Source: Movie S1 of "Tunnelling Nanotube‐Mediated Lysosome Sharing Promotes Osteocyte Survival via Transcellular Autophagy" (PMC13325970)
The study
The authors ask whether osteocytes, the long-lived cells embedded in bone, form tunnelling nanotubes (TNTs: thin F-actin-based tubes that hang above the substrate and link cells), and what, if anything, these carry. They use cell lines, primary cells and bone tissue, with live imaging, electron microscopy and co-culture tests.

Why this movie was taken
It belongs to the part on membrane-bound cargo. It is a live time-lapse of MLO-Y4 mouse osteocyte-like cells in 2D culture; no stress or drug treatment is mentioned for it. Grey is the transmitted-light image (differential interference contrast, DIC), showing cell outlines and thin processes. Red is DiD, a lipophilic dye that labels membrane-bound structures and is not specific to one organelle. Single panel, confocal microscope, 37°C and 5% CO2. The methods give one image per minute for live imaging; no clock or scale bar is visible in the two frames checked. The file has 74 frames.

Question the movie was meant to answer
How does DiD-labelled material behave over time in these cells and their thin processes, and does any of it pass from one cell to another?

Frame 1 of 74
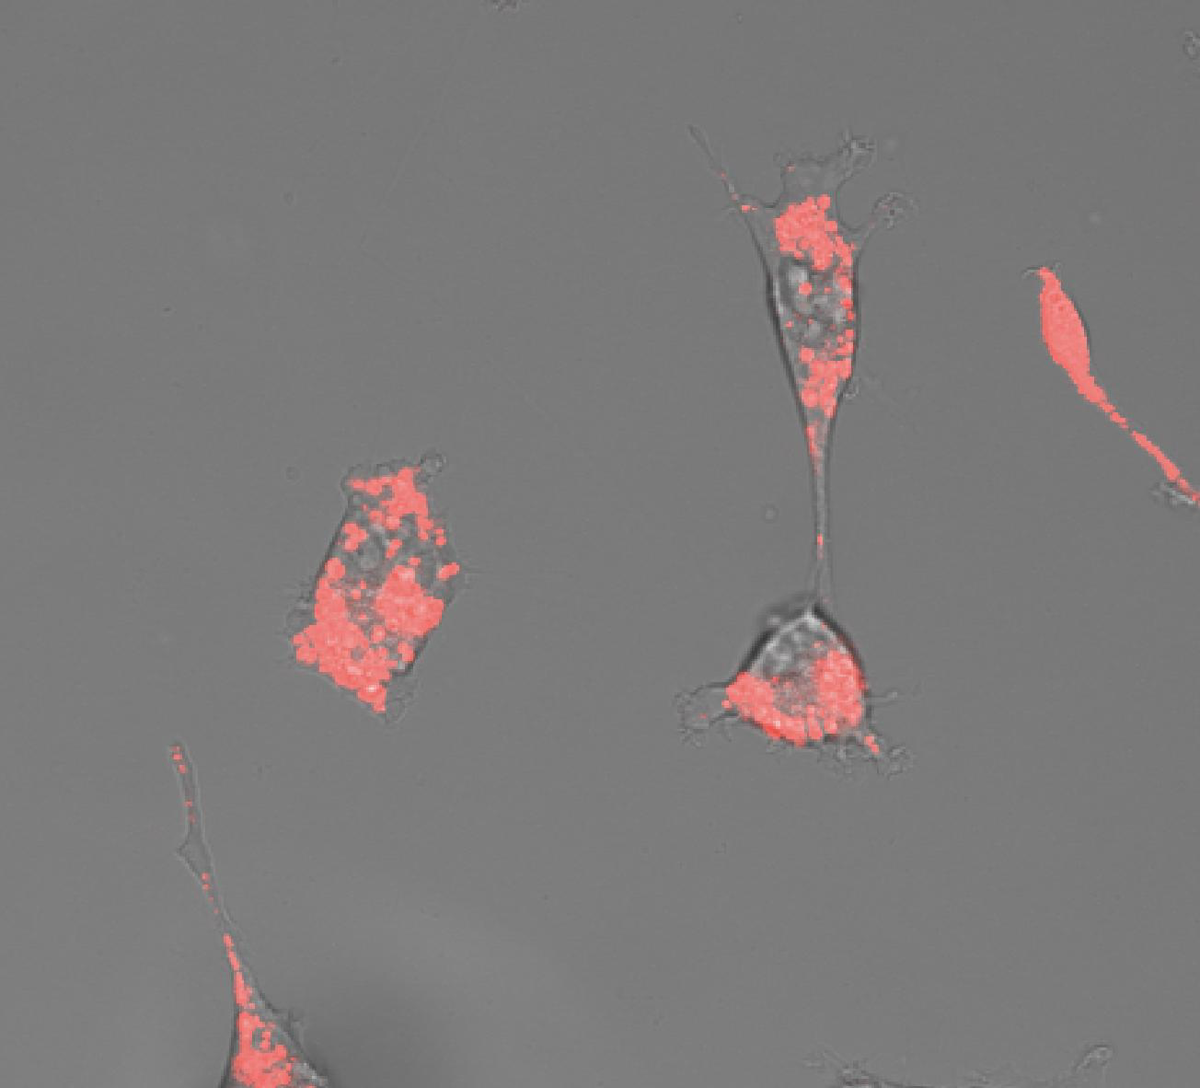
These MLO-Y4 cells model osteocytes, which in bone sit in separate lacunae and keep contact through long dendrites; here, sparse on flat plastic or glass, they must build their connections across open substrate. Actin drives the ruffles and fine protrusions at their edges, and in other cells motors carry vesicles along microtubules in thick processes and along actin in thin ones. DiD enters the plasma membrane and is then typically internalised, so the crowded puncta around the unlabelled nuclear regions are probably mostly endosomes and lysosomes, though the dye cannot identify them.

The cells already have membrane cargo both in their bodies and in their processes. One elongated cell tapers into a process that reaches the apex of a compact neighbour, with puncta dense at its base and only a few near the contact. This is the clearest candidate route for transfer, but one frame cannot show whether the two cytoplasms are continuous, whether the bridge hangs above the substrate as a TNT would, or whether it is left over from division. Another cell's long process holds scattered puncta without a visible partner, and the polygonal cell appears isolated. Because every clearly visible cell carries DiD, showing transfer will require following individual puncta across a junction.

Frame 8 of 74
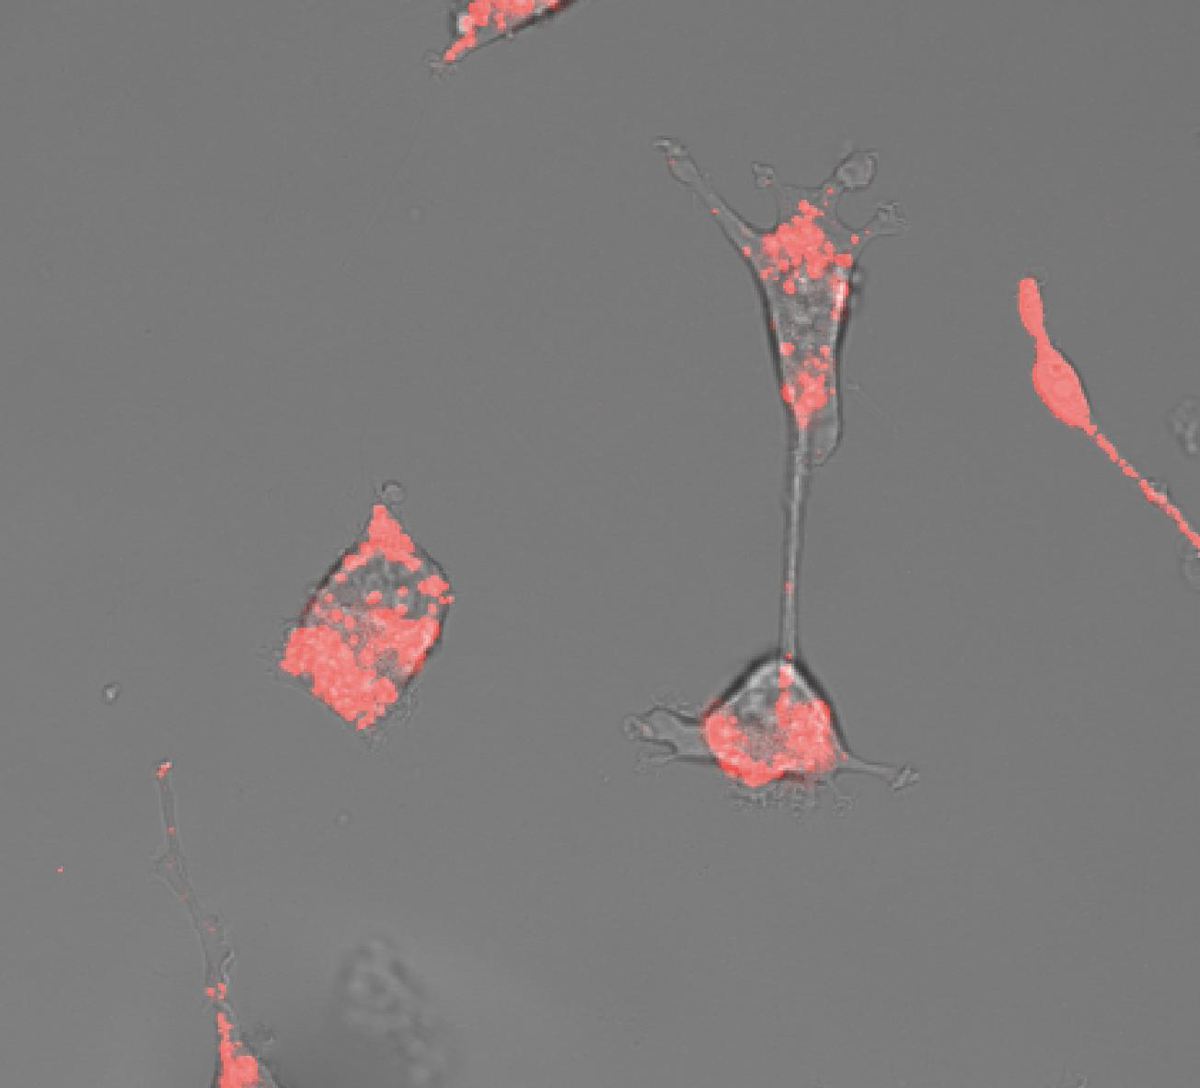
The paired cells are moving apart while staying linked, so their bridge is drawn out into a longer, more even thread. The elongated cell protrudes from its opposite end and the compact cell holds long processes and fine spikes on its free sides; opposing traction probably stretches the link. TNTs can form when touching cells separate (PMC13237313), but a late division bridge would stretch similarly.

Membrane cargo redistributes from both sides. The elongated cell withdraws the DiD puncta of its tapered neck step by step into its body by frame 5. A lone punctum in the bridge creeps toward the compact cell over frames 1 to 5, farther than stretching alone would carry it, then is lost short of the apex, so entry is possible but unseen. From frame 4 the compact cell sends up its own strand, which grows out of its main cluster to the bridge entrance and persists; by frame 8 a punctum is again in the bridge.

Elsewhere, the heavily labelled cell pushes out a DiD-filled process opposite its long beaded one.

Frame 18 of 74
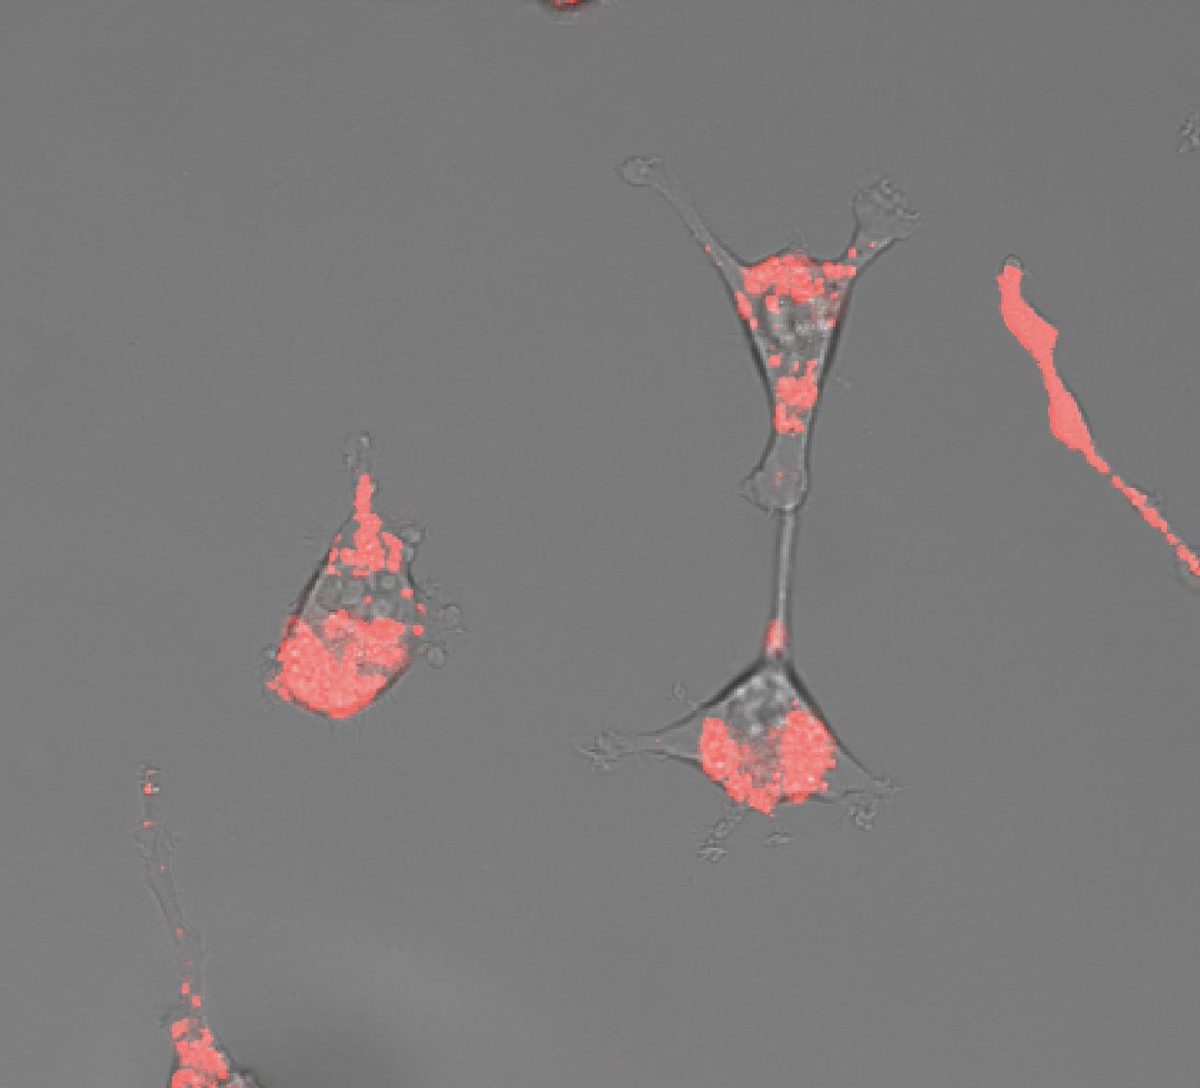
The compact cell gathers membrane cargo at the mouth of the bridge and holds it there. Between frames 8 and 11 its DiD strand leaves the cell body as a dense plug forms at the bridge base, so the strand probably moved up into it. The plug stays for the next seven minutes, cut off from the main cluster. The lone bridge punctum is no longer distinct by frame 11; it may have joined the plug, but its direction is unresolved, and nothing visibly completes a crossing.

The elongated cell advances a lobe along the bridge, probably by actin-driven protrusion, and some of its puncta follow into the neck. This shortens the thin segment while the cell bodies stay about as far apart, so the earlier separation has paused. By frame 18 the lobe holds only faint DiD, suggesting that membrane protrudes ahead of most organelles.

The polygonal cell polarises too, extending a process from its apex, with DiD-labelled cargo filling its base.

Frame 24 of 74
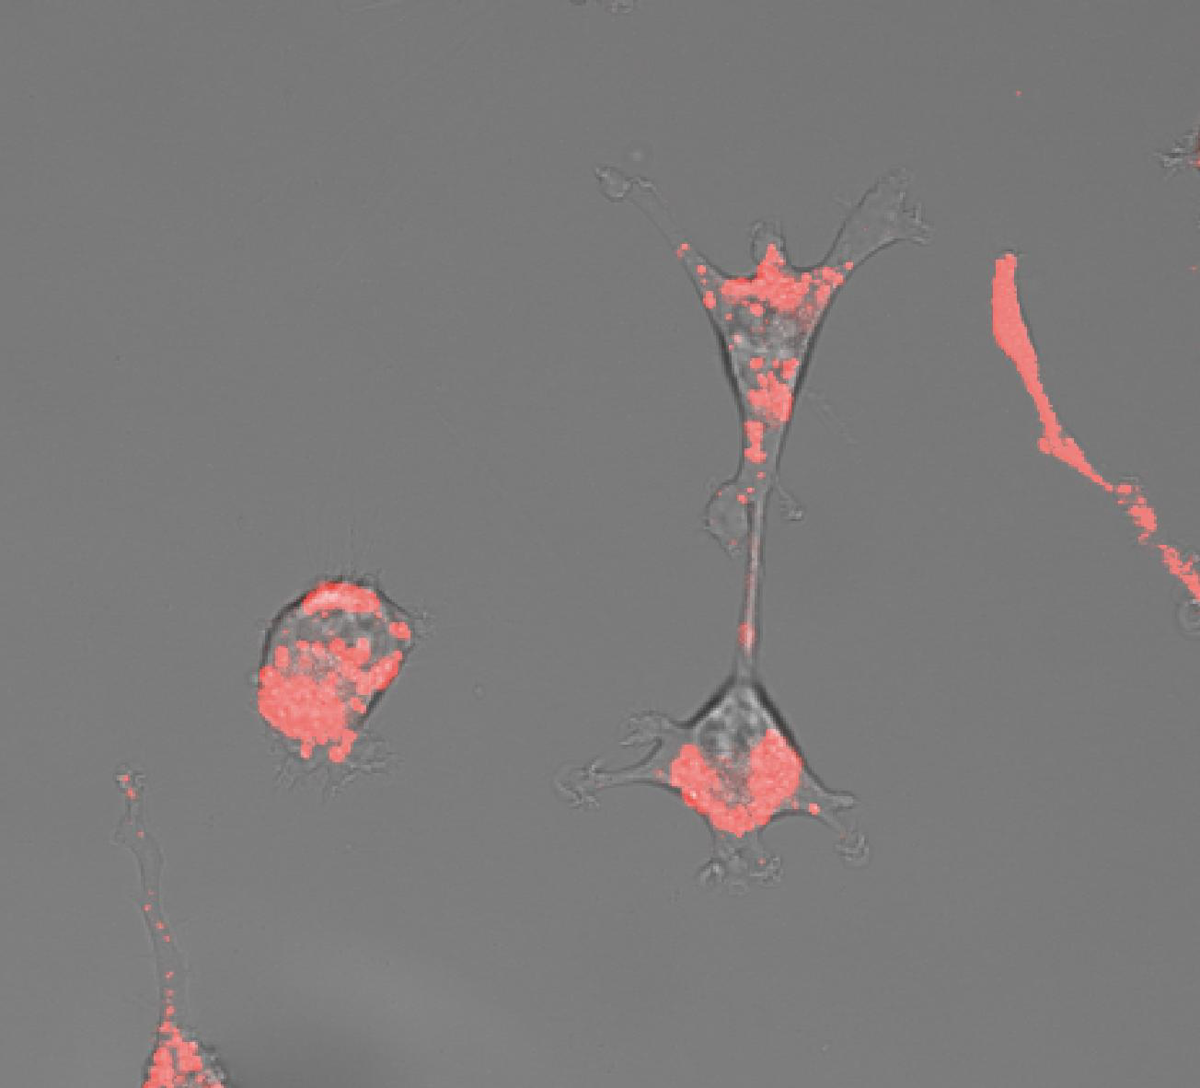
The compact cell's bridge cargo, until now parked at the mouth, moves into the bridge. The DiD plug lengthens away from the cell body by frame 21 and thins into a faint streak along the bridge by frames 22 to 23. By frame 24 a compact spot is again distinct near the compact cell, with faint label beyond it. Motors may be spreading small carriers along the thread, or the membrane itself may be stretching, though a focus shift could also dim the plug. Meanwhile the elongated cell sends puncta through its neck to the opposite entrance, so cargo now approaches from both ends, but no punctum can be followed across.

The polygonal cell reverses polarity. It shortens its apical process gradually, protrudes at the opposite end from about frame 22, then loses the process abruptly between frames 23 and 24. Adhesion release and actomyosin contraction probably drive this recoil, which leaves DiD-labelled cargo as a cap beneath the rounded edge.

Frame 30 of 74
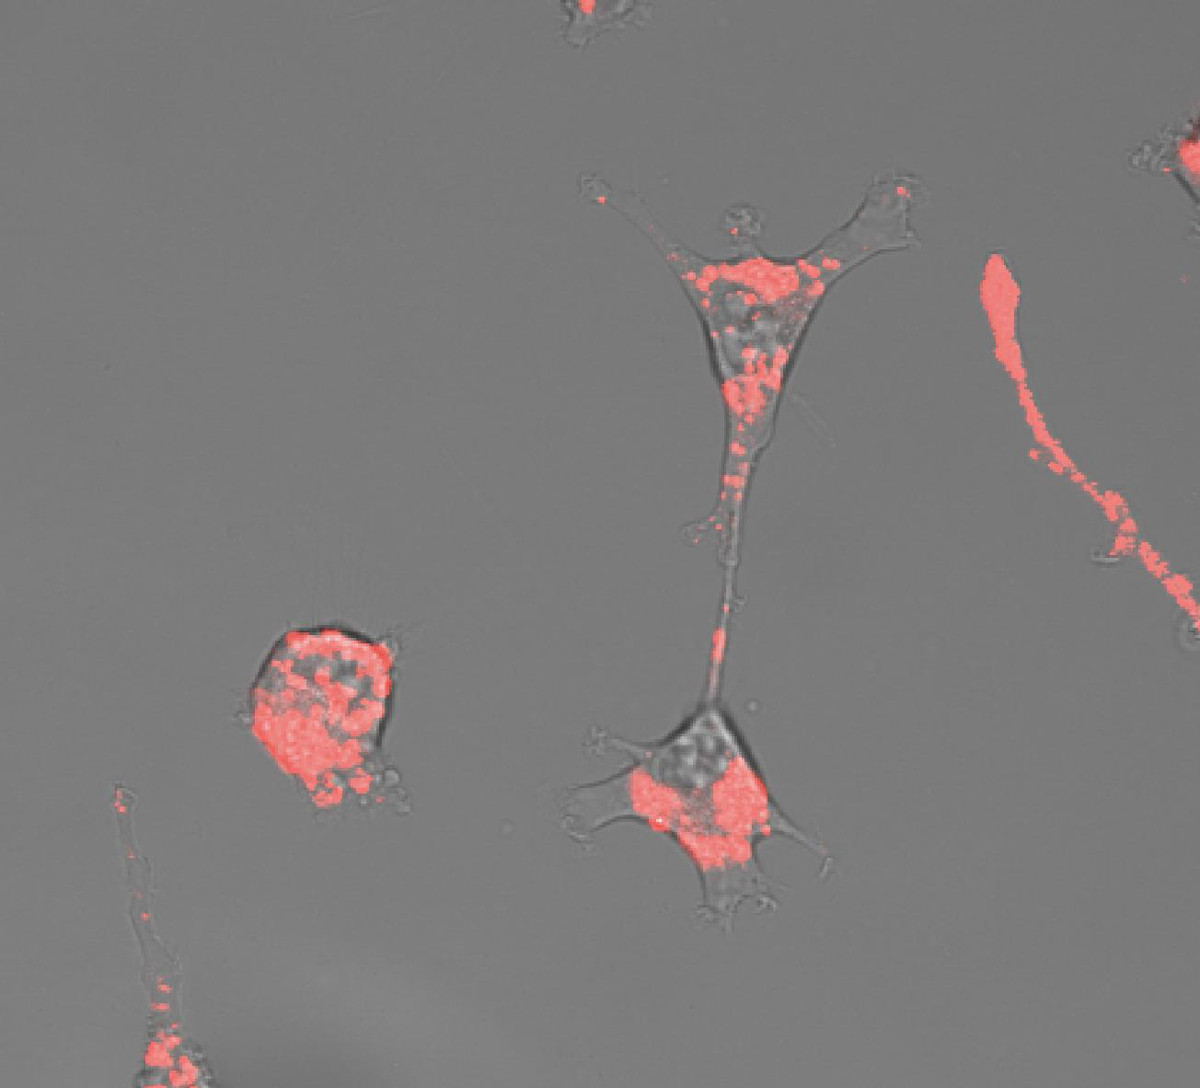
The elongated cell now sends membrane cargo outward along several processes, including the bridge. DiD puncta leave its body and reach the tips of both free arms within about four minutes, probably carried by motors. Others enter the lobe beside the bridge by frame 25. From frame 26 a small punctum is distinct in the thin segment, and over frames 28 to 30 it draws closer to the compact cell. This is the best hint so far of a direction, but the punctum stops short of the compact cell's plug and could have condensed from the earlier faint streak. The plug itself lengthens again inside the bridge, so no crossing is shown. The lobe meanwhile thins to a small side spine.

The polygonal cell shifts away from its lost process. A brief corner protrusion, filled with puncta by frames 26 to 28, retracts by frame 30, and the DiD cap spreads around the nuclear region, consistent with unstable polarity after the recoil.

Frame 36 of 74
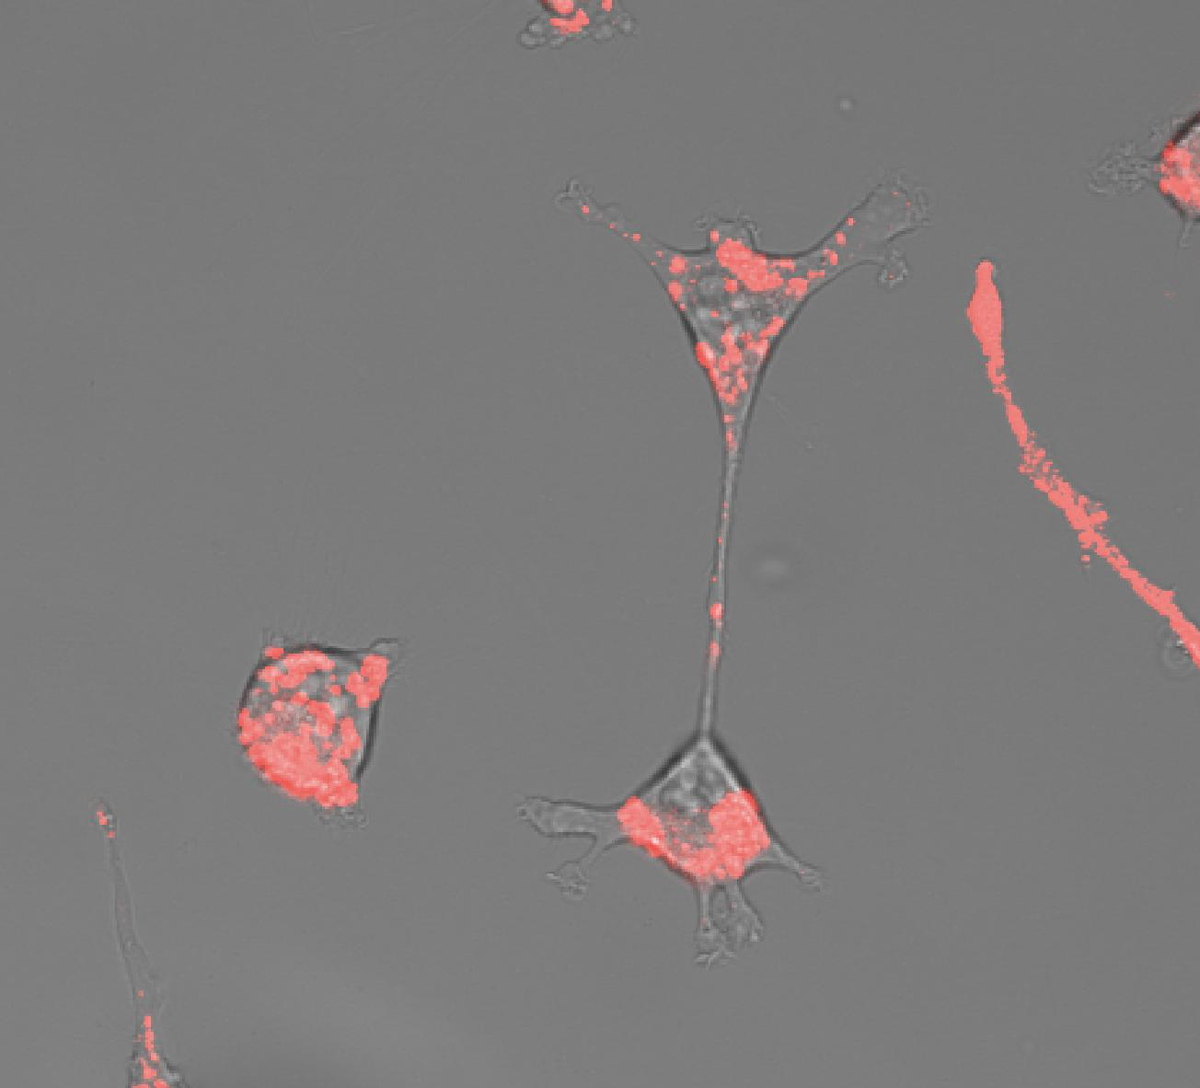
The linked cells resume separating, and their connection becomes a longer, straighter thread. The elongated cell's side spine is resorbed by frame 33 and its broad neck narrows, so its remaining membrane was probably drawn into the bridge or back into the body. The compact cell shifts away while extending branched processes on its free sides, consistent with opposing traction.

Membrane cargo moves away from the compact cell. The small punctum becomes hard to separate from the plug around frame 32. The plug nearly holds its place on the substrate until frame 35 while the compact cell's apex recedes, then splits, and by frame 36 two distinct spots lie farther along the bridge, both closer to the elongated cell. That one-minute step is too abrupt for stretching alone, so motor transport or membrane flow probably contributes. Because the plug formed from the compact cell's strand, this favours cargo moving from the compact cell toward the elongated one, although the incoming puncta may have mixed with it. Fine puncta from the elongated cell's neck file into the bridge in frames 33 to 35, but most of the neck cargo is gone by frame 36.

The polygonal cell retracts its blebbed, cargo-filled edge by frame 33, remaining compact.

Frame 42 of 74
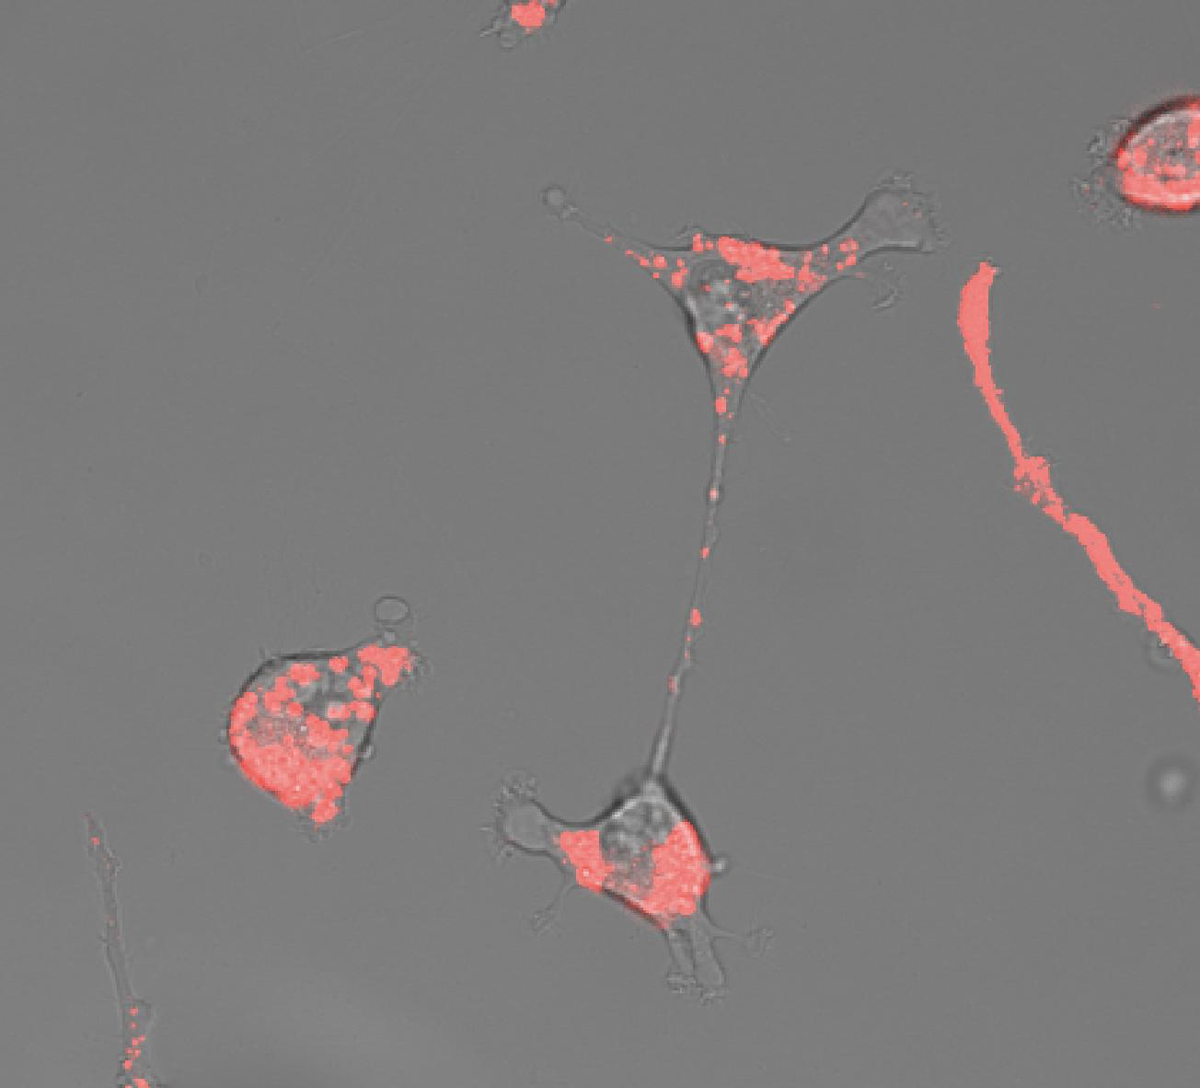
The linked cells keep separating, as the compact cell turns and shifts toward the polygonal cell. It loses the long process on its opposite side by frames 41 to 42, and its leading process shortens into a bulb. The bridge tilts and lengthens, probably under traction.

Membrane cargo moves within the bridge but does not cross it. The two main spots spread apart by frame 38, then sit almost touching in frames 40 to 41. Uniform stretching would only separate them, so motors or local membrane flow probably contribute, although their identities are uncertain between frames. A fainter spot lags nearer the compact cell from frame 37, yet never reaches its apex. By frame 42 puncta are spaced from the elongated cell's neck along the thread, consistent with supply from that side.

The polygonal cell repolarises, loading its corner process with DiD-labelled cargo. A clear, DiD-free bubble at the tip by frame 42 is probably a bleb, where pressure pushes membrane out ahead of organelles.

